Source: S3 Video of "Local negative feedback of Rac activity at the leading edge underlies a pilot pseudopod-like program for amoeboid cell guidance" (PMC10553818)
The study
The authors use blue light to recruit endogenous PI3K to the plasma membrane (opto-PI3K), making the lipid PIP3 at chosen places in migrating neutrophil-like HL-60 cells, and ask how the cells use such signals for guidance. Cells crawl on glass under agarose and are imaged by TIRF microscopy, which shows the cell footprint near the glass.

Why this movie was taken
In other assays the light spot keeps a fixed orientation in the lab frame. Here, computer tracking repositions it to keep targeting one lateral edge of the cell relative to its direction of movement. Four separately performed assays were extracted and overlaid, so overlaps between cells are not real contacts. The grey image is Pak-PBD-mCherry, a biosensor for active Rac (darker appears to mean more signal; not stated). Each cell seems to have its own colour for outline, centre dot and path. Axes are in µm; frame interval, light onset and edge targeted are not given in the caption.

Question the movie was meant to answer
How do the path of a migrating cell and its Rac signal behave when the light keeps following one edge?

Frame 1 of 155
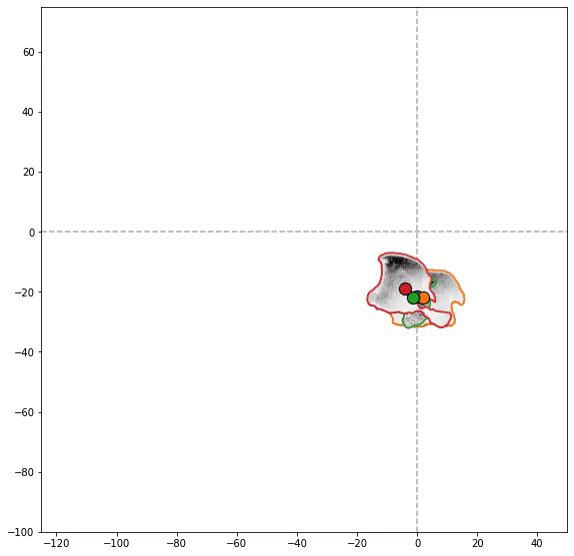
These HL-60 cells are neutrophil-like crawlers that move by keeping one front and one back. At the front, active Rac drives branched actin assembly and pushes out a broad lamellipod; at the rear, RhoA and myosin contraction retract the tail, as known from other work. PI3K makes PIP3, which can promote Rac activation, and Rac and actin can feed back to sustain the front. Opto-PI3K lets light add PIP3 at one flank, and because the spot follows the cell, turning does not carry the cell out of its stimulus. The test is whether the flank keeps capturing Rac activity and so keeps steering the cell, or whether the cell adapts and ignores a constant input.

At the start, the most exposed cell already looks polarized: Pak-PBD is concentrated along its broad upper margin and fades toward the opposite end, where a narrow lobe is probably its tail. A second, partly covered cell has a weaker Rac signal toward its upper edge. The other two are too hidden to judge. The cells have been placed near a common start, and no paths are drawn yet, so direction is inferred from Rac and shape, and no response to light can be read.

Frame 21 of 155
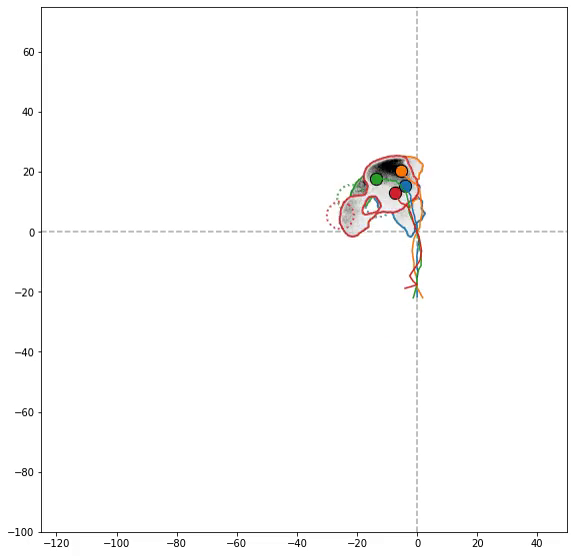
The cells first crawl persistently forward, then PI3K is switched on at one flank and a second Rac zone appears there before any turn. Their paths run up the vertical axis and converge at the origin, confirming the direction inferred from Rac, and the most exposed cell retracts its rear lobe early on. Dotted circles, probably the light spots, appear at the left flank relative to travel in frame 12, as the cells reach the origin, so the tracks were probably aligned to light onset.

In the exposed cell, a faint Pak-PBD patch that stops at the edge of the spot is already present in that first lit frame. Within about five frames it is roughly twice as bright as a pale strip dividing it from the old front, though still far weaker than that front. The same light is known to enrich Pak-PBD in the activated zone of unpolarized HL-60 cells (PMC13279283). The lit rim then grows into a lobe, and a cleft, later an enclosed gap in the footprint, separates it from the front, so the cell seems to run two protrusions at once and its centre advances more slowly. Another cell's centre turns sharply left, and the other two drift that way. The flank has started Rac activity in the exposed cell without capturing the main front; overlap hides much of the others.

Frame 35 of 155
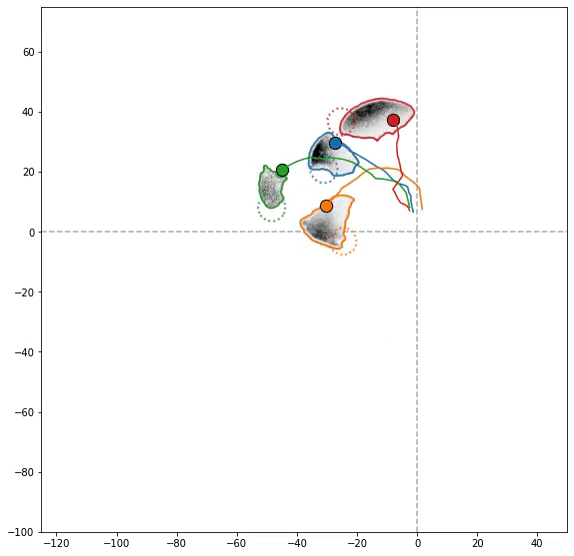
The cells now resolve the contest between old front and illuminated flank, with different outcomes. The cell that was running two protrusions loses its flank lobe almost at once and keeps its established front, but that front pays a price: the footprint shrinks and its strongest Pak-PBD signal falls by about 40% before both recover and the front broadens into a fan. It travels nearly straight on. Competition for a shared limit, such as membrane tension or polarity components, could explain the lost lobe, although it may also have lifted out of the TIRF field. Late in the interval, the strongest Pak-PBD signal lies toward the lit side of this front, perhaps the start of a turn.

The cell that turns furthest emerges from the overlap already heading back obliquely down, with Pak-PBD concentrated along the new leading side. Its spot has moved round with the flank, so the stimulus still lies to its left. Another cell arcs the same way with weaker, diffuse signal; the fourth advances obliquely with Rac at its left margin. The decisive part of the sharpest turn was hidden, so it could have been rotation of the old front or its replacement.

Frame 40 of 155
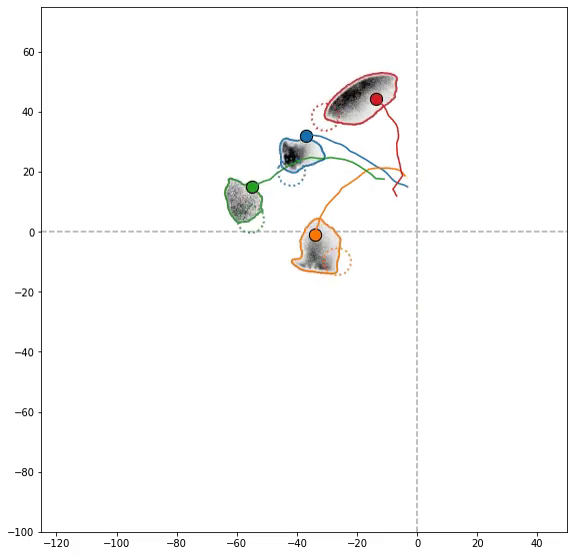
The cell whose original front beat its flank lobe is now turning, so losing that contest delayed its response rather than ending it. Its path bends toward the lit side, and its Rac-rich margin, still one continuous fan with no separate second front, swings round as the trailing edge smooths. This supports steering by rotation. Local PIP3 probably biases where Rac feedback is renewed along that front while the unlit side gives way.

The cell that turned furthest straightens its path downward. Its old tail retracts into a blunt rear peak, and Pak-PBD lies along a flattened leading margin, with a pointed corner left on the unlit side. In the compact cell beside it, Pak-PBD becomes patchy, then strengthens again nearer the spot as its path levels, suggesting that Rac activity is redistributed before the cell turns fully.

The weak-signal cell advances obliquely with little further turning, its footprint broadening. Its Pak-PBD remains diffuse, so continued targeting does not guarantee a constant turning rate.

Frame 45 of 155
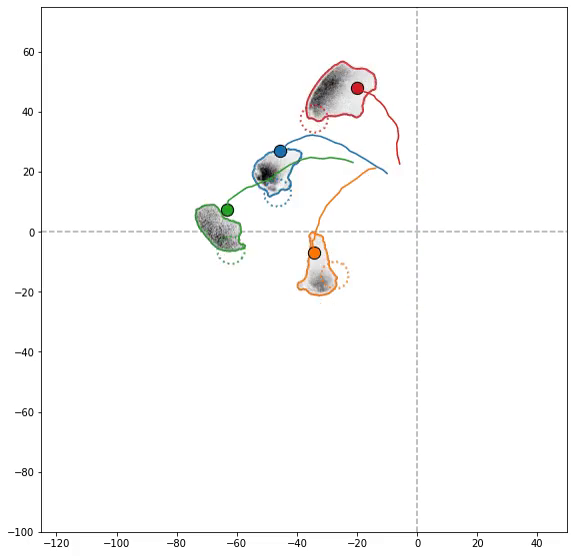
The turned cell loses and rebuilds its front on the same axis. Its broad leading edge collapses to a narrow tip, Pak-PBD falls to about half, and then Rac activity returns at the same end as the margin fans out and the rear tapers into a tail. Some polarity memory, perhaps actomyosin at the rear or residual front components, probably outlasts the dip in Rac. The heading holds while Rac is low, and only as Rac returns does the path tip about 20° further left, to straight down, so PIP3 at the left flank probably needs an active front before it can steer.

The weak-signal cell resumes turning: its footprint stretches into a crescent, a pointed end reaches toward the spot, and its path bends downward. In the compact cell, Pak-PBD merges from patches into one zone, then shrinks inward as a paler lobe extends toward the light and the path dips. Protrusion and strongest Rac signal therefore need not coincide.

The broad-fronted cell keeps rotating its Rac-rich edge leftward, while its rear indents as it probably retracts unevenly.

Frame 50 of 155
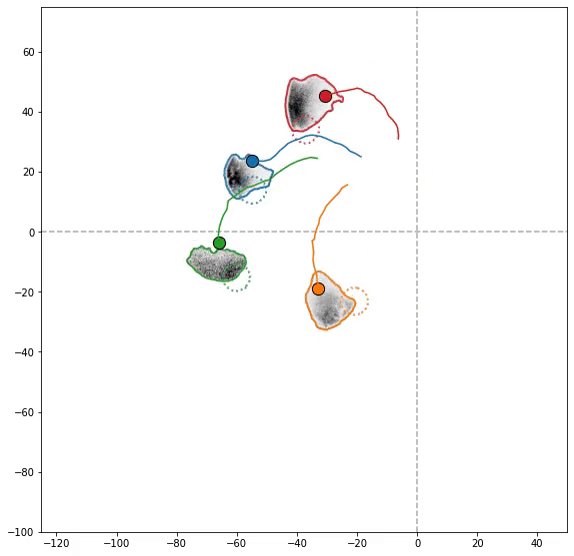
Three of the cells keep steering leftward while the compact cell turns back, so a protrusion toward the light does not by itself commit a cell to turning. In the compact cell, the pale lobe near the spot retracts, while Pak-PBD spreads into patches along the older leading margin, which fans out. Its path swings about 30° away from the light, back to level, so the established front probably outcompetes the lit flank again, despite ongoing PIP3 input.

The weak-signal cell does the opposite: its crescent swings into a broad front facing down, and Pak-PBD strengthens at the end nearest the spot, which suggests that Rac activity is now being reinforced there. The broad-fronted cell completes roughly a quarter turn with its Rac band still spanning the whole leading edge, as its rear gathers into a ragged tail.

The previously straight cell pulls in its long tail, loses its unlit corner and extends a pale lobe into the spot. Its path bends only slightly, and its strongest Rac signal remains at the old front.

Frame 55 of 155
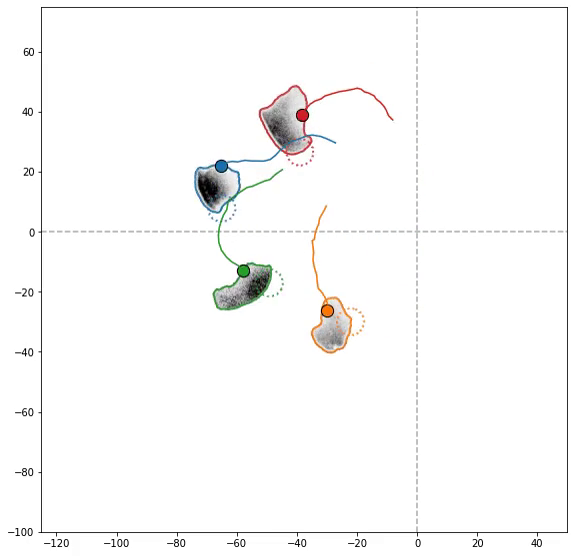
The weak-signal cell now shows the clearest coupling between Rac and steering. Pak-PBD rises steeply at the end of its crescent beside the spot while the unlit end stays paler, and the whole front swings from facing down to facing obliquely back toward its starting side. Rac strengthens as the turn proceeds, so continued PIP3 input is probably still being amplified, with no sign yet of adaptation in this cell.

The compact cell withdraws its trailing lobe and gathers patchy Pak-PBD into a dense zone behind its leading margin. Its path only begins to dip as the front extends into the spot. The broad-fronted cell draws in its ragged tail and heads obliquely downward; a small lobe forms at its lit corner although its Rac band stays along the front and pales.

In the previously straight cell, the lit lobe merges into a narrowed front that veers slightly toward the light. A new bulge then appears on the unlit side, so its front can still explore away from the stimulus.

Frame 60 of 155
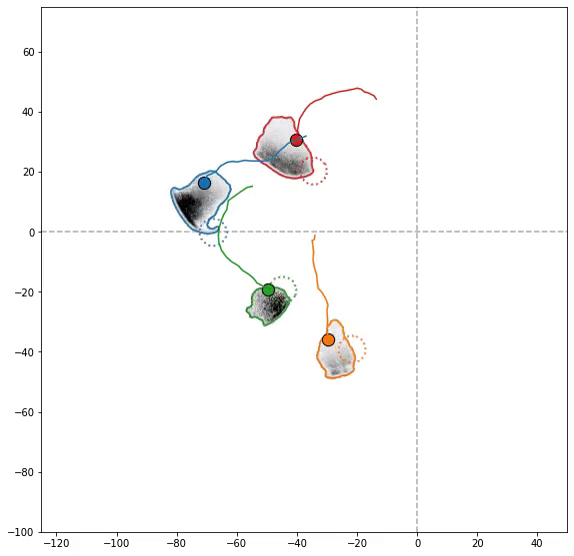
The weak-signal cell, having committed its Rac activity to the lit side, now dismantles the opposite arm. Its unlit end shortens into a ragged stub and the crescent becomes a compact footprint, while Pak-PBD stays strongest near the leading, lit-side margin. Its path runs obliquely with little further bending, so front consolidation and turning are separable; contraction probably clears the arm that Rac no longer supports.

The broad-fronted cell carries its rotation further: Pak-PBD fades from its former leading side and gathers along the downward-facing margin toward the spot, absorbing the lit corner lobe. This strengthens the case for steering by Rac redistribution.

The compact cell's path bends downward as a thin, hooked lobe grows into the light. Its dense Pak-PBD zone stays behind the older fan, so the turn proceeds with peak Rac still at the old front and only a pale protrusion at the spot.

The previously straight cell throws out a lit-side lobe, then withdraws it and narrows. Pak-PBD remains weak and its heading barely changes, consistent with a transient protrusion that Rac feedback failed to stabilize.

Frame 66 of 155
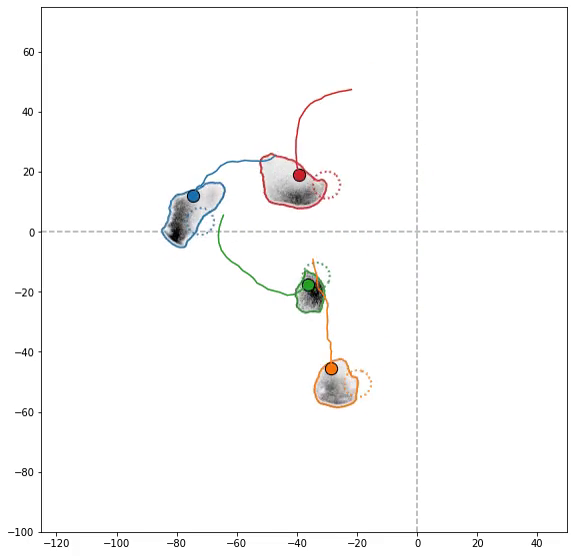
The weak-signal cell, whose Pak-PBD is now strong, keeps turning toward its lit flank and is now past three-quarters of a full circle. Its path levels and then rises as the lower, unlit end shortens, Rac activity stays high on the spot-facing side, and a pointed lobe finally enters the light. Its turning has not faded under sustained PIP3; the tracked spot probably keeps renewing the bias.

In the compact cell, the hooked lobe disappears almost at once, and turning stalls with it. The older front narrows, with Pak-PBD densest toward its tip and the rear drawn out into a tail, and the path wavers around the same oblique heading. An elongated cell with Rac at one end and a long rear probably resists being steered from the side.

The broad-fronted cell now heads down, and its strongest Pak-PBD shifts along the front toward the light before a lobe extends there, so here Rac precedes protrusion.

The previously straight cell retracts its tail and rebroadens with modestly stronger Pak-PBD, yet barely turns.

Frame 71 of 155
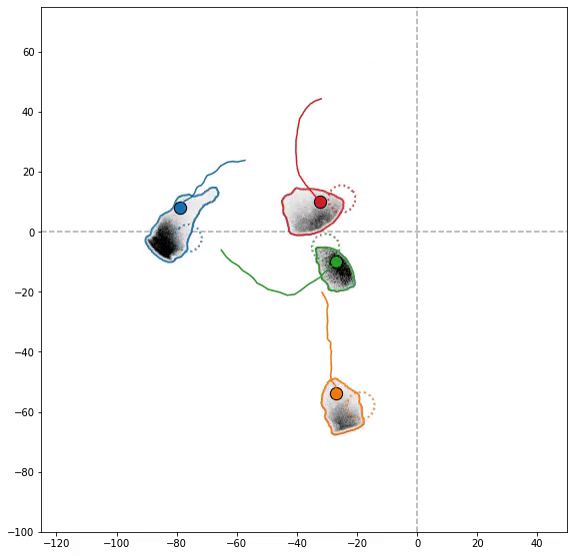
The cells show that a strong Rac front can carry a cell straight as readily as it turns it. The weak-signal cell, which had kept turning as its Pak-PBD rose, now moves obliquely back up on a nearly straight path. It spreads into a front broadside to travel, with Pak-PBD densest along the leading margin rather than beside the spot. This could be a pause or the start of adaptation.

The compact cell's Pak-PBD patches consolidate into one intense zone as its front fans out and its rear thins into a tail. Its heading holds despite the lit flank, probably because Rac feedback and rear contraction reinforce the existing axis.

The broad-fronted cell keeps steering: its lit lobe merges into the front, its path bends toward the light and its thin tail retracts.

The previously straight cell extends a pale lobe into the spot, which hooks and rapidly withdraws while Rac stays at the old front. Its path veers only slightly, another protrusion that failed to stabilize.

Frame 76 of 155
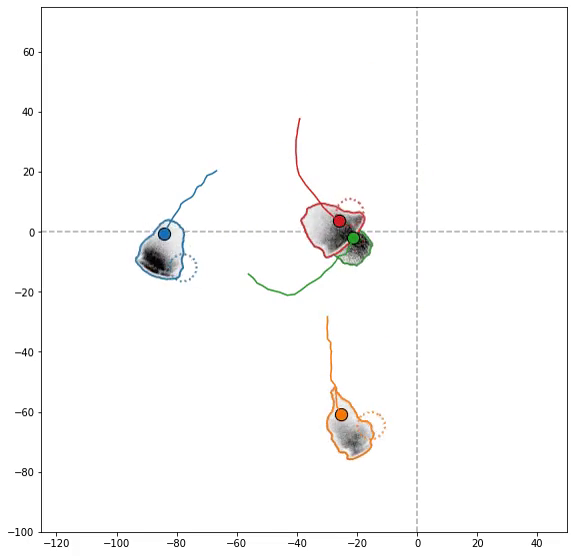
The compact cell now gives way to its lit flank, after its strong Rac front had seemed to hold its heading. Its thin tail shortens to a hook and then disappears as the path steepens downward. The front fans toward the light, and its dense Pak-PBD zone spreads along the leading margin. A small lobe briefly pokes into the spot and is gone again, so the turn rests on the whole front. Clearing the tail may free the cell's axis to rotate.

The weak-signal cell's path also bends upward again, which favours a pause over lasting adaptation, although overlap soon hides its lit side. The broad-fronted cell veers slightly farther left as Pak-PBD intensifies toward its leading side and a corner extends near the spot; the latest signal there is confounded by overlap.

The previously straight cell draws its rear into a tail and puts a ragged lobe into the light. Its Pak-PBD becomes more diffuse and its heading tilts slightly toward the spot, but the lobe has not yet captured the strongest Rac signal.

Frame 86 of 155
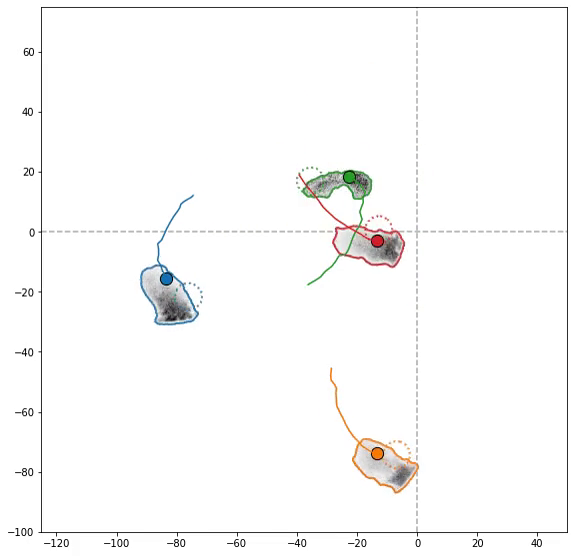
All four cells are now steering toward the lit flank, and the weak-signal cell has gone past a full circle, so its turning has not worn out, even if local PIP3 signalling could still be partly damped. It emerges from the overlap heading up, then sends a thin arm into the spot. The arm's footprint is first broken by a gap, then fills in as a continuous, Pak-PBD-positive crescent, and the cell's centre shifts leftward. Here a new lit-side protrusion survives alongside the older Rac-rich end, so steering is not always simple rotation of one front.

The previously straight cell finally turns clearly: its tail retracts, its front fans toward the light, and its path curves. A hooked lobe in the spot vanishes while Pak-PBD gathers at the narrowed front, so the turn does not depend on that lobe.

The compact cell swings downward while a tapered tail is still present, so tail clearance is not required as I suggested; its Pak-PBD then extends toward the lit corner. The broad-fronted cell elongates and veers closer to horizontal, with Rac confined to its leading end.

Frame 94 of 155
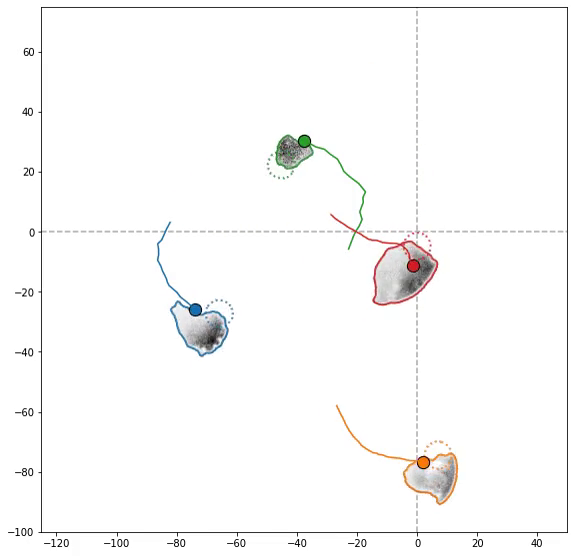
The weak-signal cell completes a handover from its old front to its lit-side arm, which strengthens the exception to steering by rotation. Pak-PBD concentrates at the arm's end as the former Rac-rich end pales, narrows into a tail and retracts, and the path bends left. The new front probably won through Rac feedback, while contraction cleared the old one.

The previously straight cell also joins a lit lobe to its front, without an immediate turn. Its front narrows and Pak-PBD weakens, then a thin lobe fills in and joins a broad margin with renewed Rac activity, and its path levels, tipping slightly away from the light at the end.

The broad-fronted cell goes further that way: a hooked lobe enters the spot but disappears, while the footprint spreads on the unlit side and the path bends about 40° away from the light. PIP3 therefore biases the front without dictating every move.

The compact cell shortens its tail and fans out, moving obliquely toward its lit side with Rac still strongest at the older front.

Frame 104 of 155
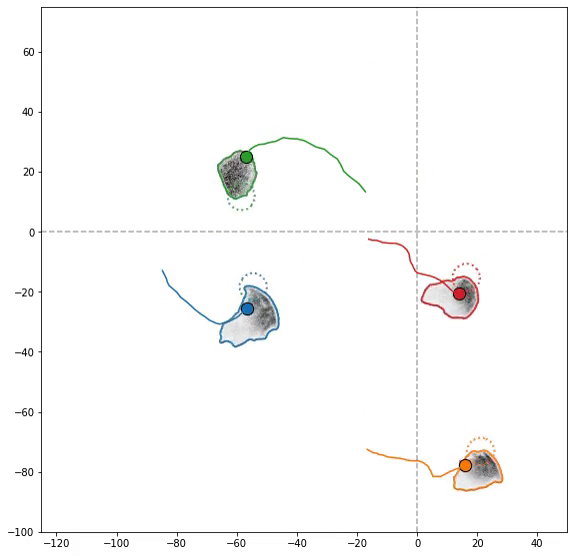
The cells resume turning toward their lit flank, even after moving away from it, so PIP3 still biases the front. The compact cell shows this best: its Pak-PBD zone spreads from the old downward tip along the leading margin and becomes a crescent reaching the spot. A corner grows into the light while the opposite end pales, and the path swings from downward to upward, again suggesting front rotation.

The previously straight cell does not keep its lit lobe: the lobe shrinks, Rac gathers at the unlit corner and the path dips away. Pak-PBD then weakens as the front narrows; a new lit lobe forms, the tail retracts and Rac rebuilds beside the spot as the path climbs. That weak phase may have let PIP3 bias where Rac feedback restarted.

The broad-fronted cell shrinks its footprint and veers back, with Rac shifting toward the spot late. The weak-signal cell curves into a second circle, retracting its unlit end while Rac stays diffuse.

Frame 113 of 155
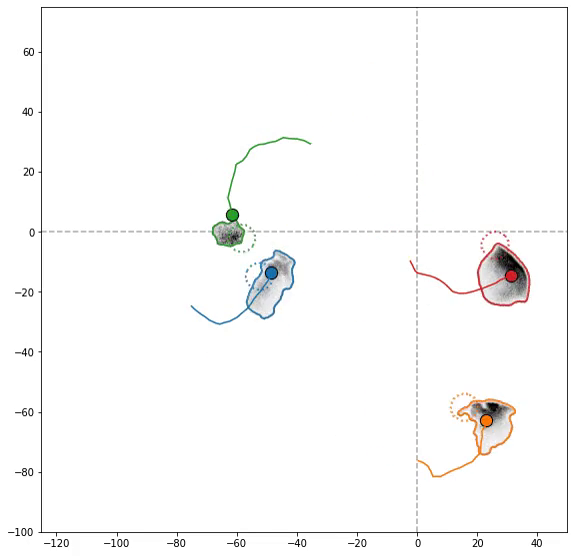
The cells now steer toward the light while their Rac is strong, so a dip in Rac is not required for PIP3 to bias a front, a qualification to my earlier suggestion. The broad-fronted cell draws its tail to a point and retracts it. Its front then fans out, Pak-PBD becomes intense and extends to the lit corner, and the path bends upward, consistent with PIP3 reinforcing Rac feedback on that side.

The previously straight cell turns nearly straight up. Its first hooked lobe in the spot stays pale and is withdrawn, then another forms, while the Rac-rich old front rotates, so the first lobe was not needed for the turn.

The compact cell narrows and its Pak-PBD fades, yet it tips upward by about another 30°, so steering here does not need strong Rac either. The weak-signal cell swings downward in its second circle: its lit hook is lost as the footprint shrinks abruptly, probably through rear retraction or partial lifting from the glass, and Pak-PBD persists toward the leading end.

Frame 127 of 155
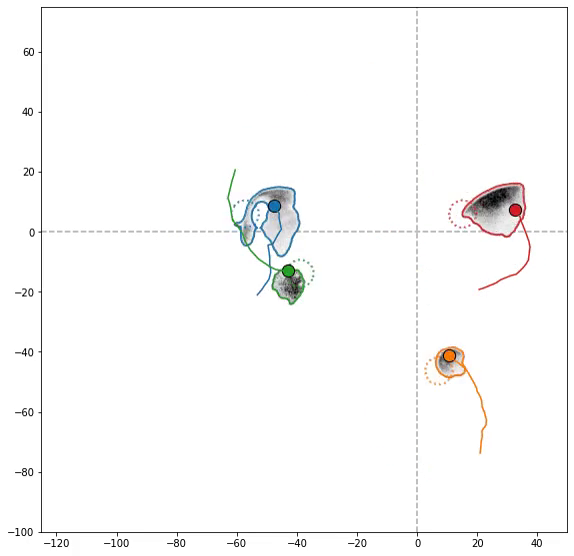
The previously straight cell rebuilds its front beside the light after nearly losing it, which again suggests that a low-Rac phase leaves a cell easy to bias. Its hooked lobe is absorbed, its footprint shrinks to a small remnant with faint Pak-PBD, and its path bends left by about 60° as it shrinks. Only then does Rac return, strongest inside the spot, as the cell spreads again along its new oblique line. The turn therefore precedes the visible Rac recovery, although partial lifting from the glass could shift the apparent path.

The broad-fronted cell reaches the same turn with Rac high throughout: Pak-PBD spreads along the margin into the lit corner, the rear pulls in, and the heading swings past vertical.

The weak-signal cell re-expands quickly into a crescent, so its earlier shrinkage was probably partial lifting. It then retracts the unlit end as Rac gathers toward the spot, and curves on round its second circle.

The compact cell heads upward, fans out and sends a curved arm through the spot. A gap beneath the arm opens into a cleft, and Pak-PBD marks both the arm's tip and the old front, so the competition between them is unresolved.

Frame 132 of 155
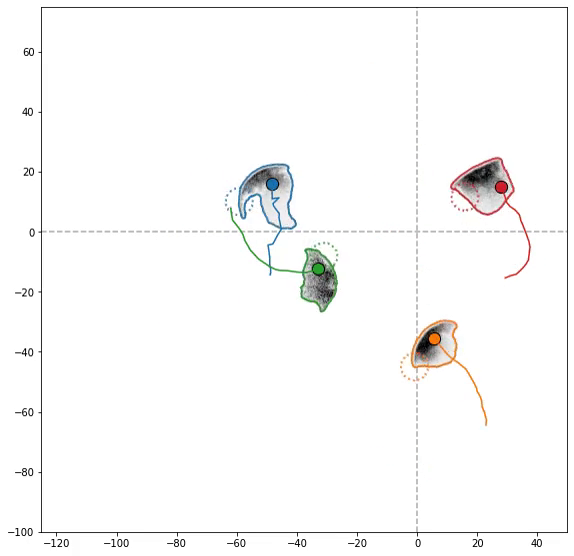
The compact cell's contest between arm and old front ends with the old front winning, but that front then takes over the lit side itself. The curved arm drops out of the footprint, briefly returns as a pale, ragged lobe without its Pak-PBD-rich tip, and is gone. A new hook then grows from the established front, and Pak-PBD intensifies along the front and into the hook as one band. Rac extending from an existing front probably outcompetes a separate patch; the path stays nearly vertical, so steering has not followed yet.

The previously straight cell expands from its remnant into a fan, with strong Pak-PBD beside the spot. This supports PIP3 biasing where Rac restarts, although the path holds its oblique line.

The weak-signal cell spreads broadside to travel and pushes a pale corner toward the light, but Rac stays denser toward its leading and unlit side and its path only begins to tip upward. The broad-fronted cell keeps Rac along its front and holds its oblique heading, a pause in its turn.

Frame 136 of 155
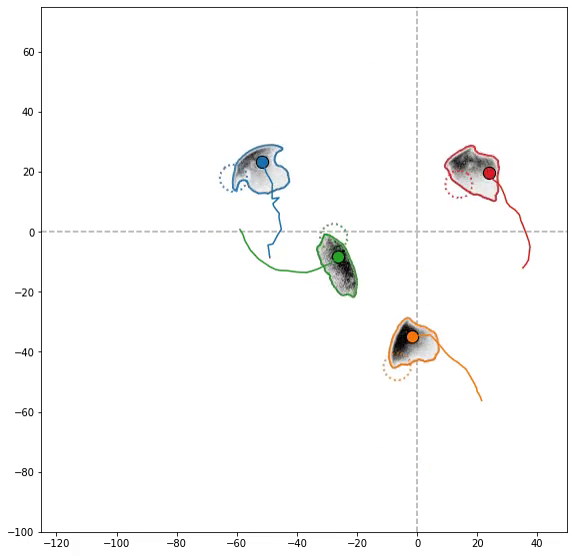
The previously straight cell now converts its restarted Rac zone into a turn, the steering that its earlier oblique path had not yet shown. Pak-PBD forms an intense band along the leading margin into the lit corner, and the path levels toward the light. A small lobe pokes into the spot and mostly withdraws, so the sustained band probably matters more than that protrusion.

The compact cell's path also begins to bend toward its lit side. Its long rear lobe retracts quickly, leaving a rounded back, probably through myosin contraction. The hook in the light then shortens, and Pak-PBD along the front dips and partly recovers, so turning did not need ever-rising Rac.

The weak-signal cell narrows broadside to travel as its rear pulls in, and Pak-PBD condenses along the leading margin. Its path tips upward although the lit corner stays paler, so peak Rac need not sit at the spot. The broad-fronted cell advances obliquely as its Pak-PBD pales and becomes patchy, with little further turning.

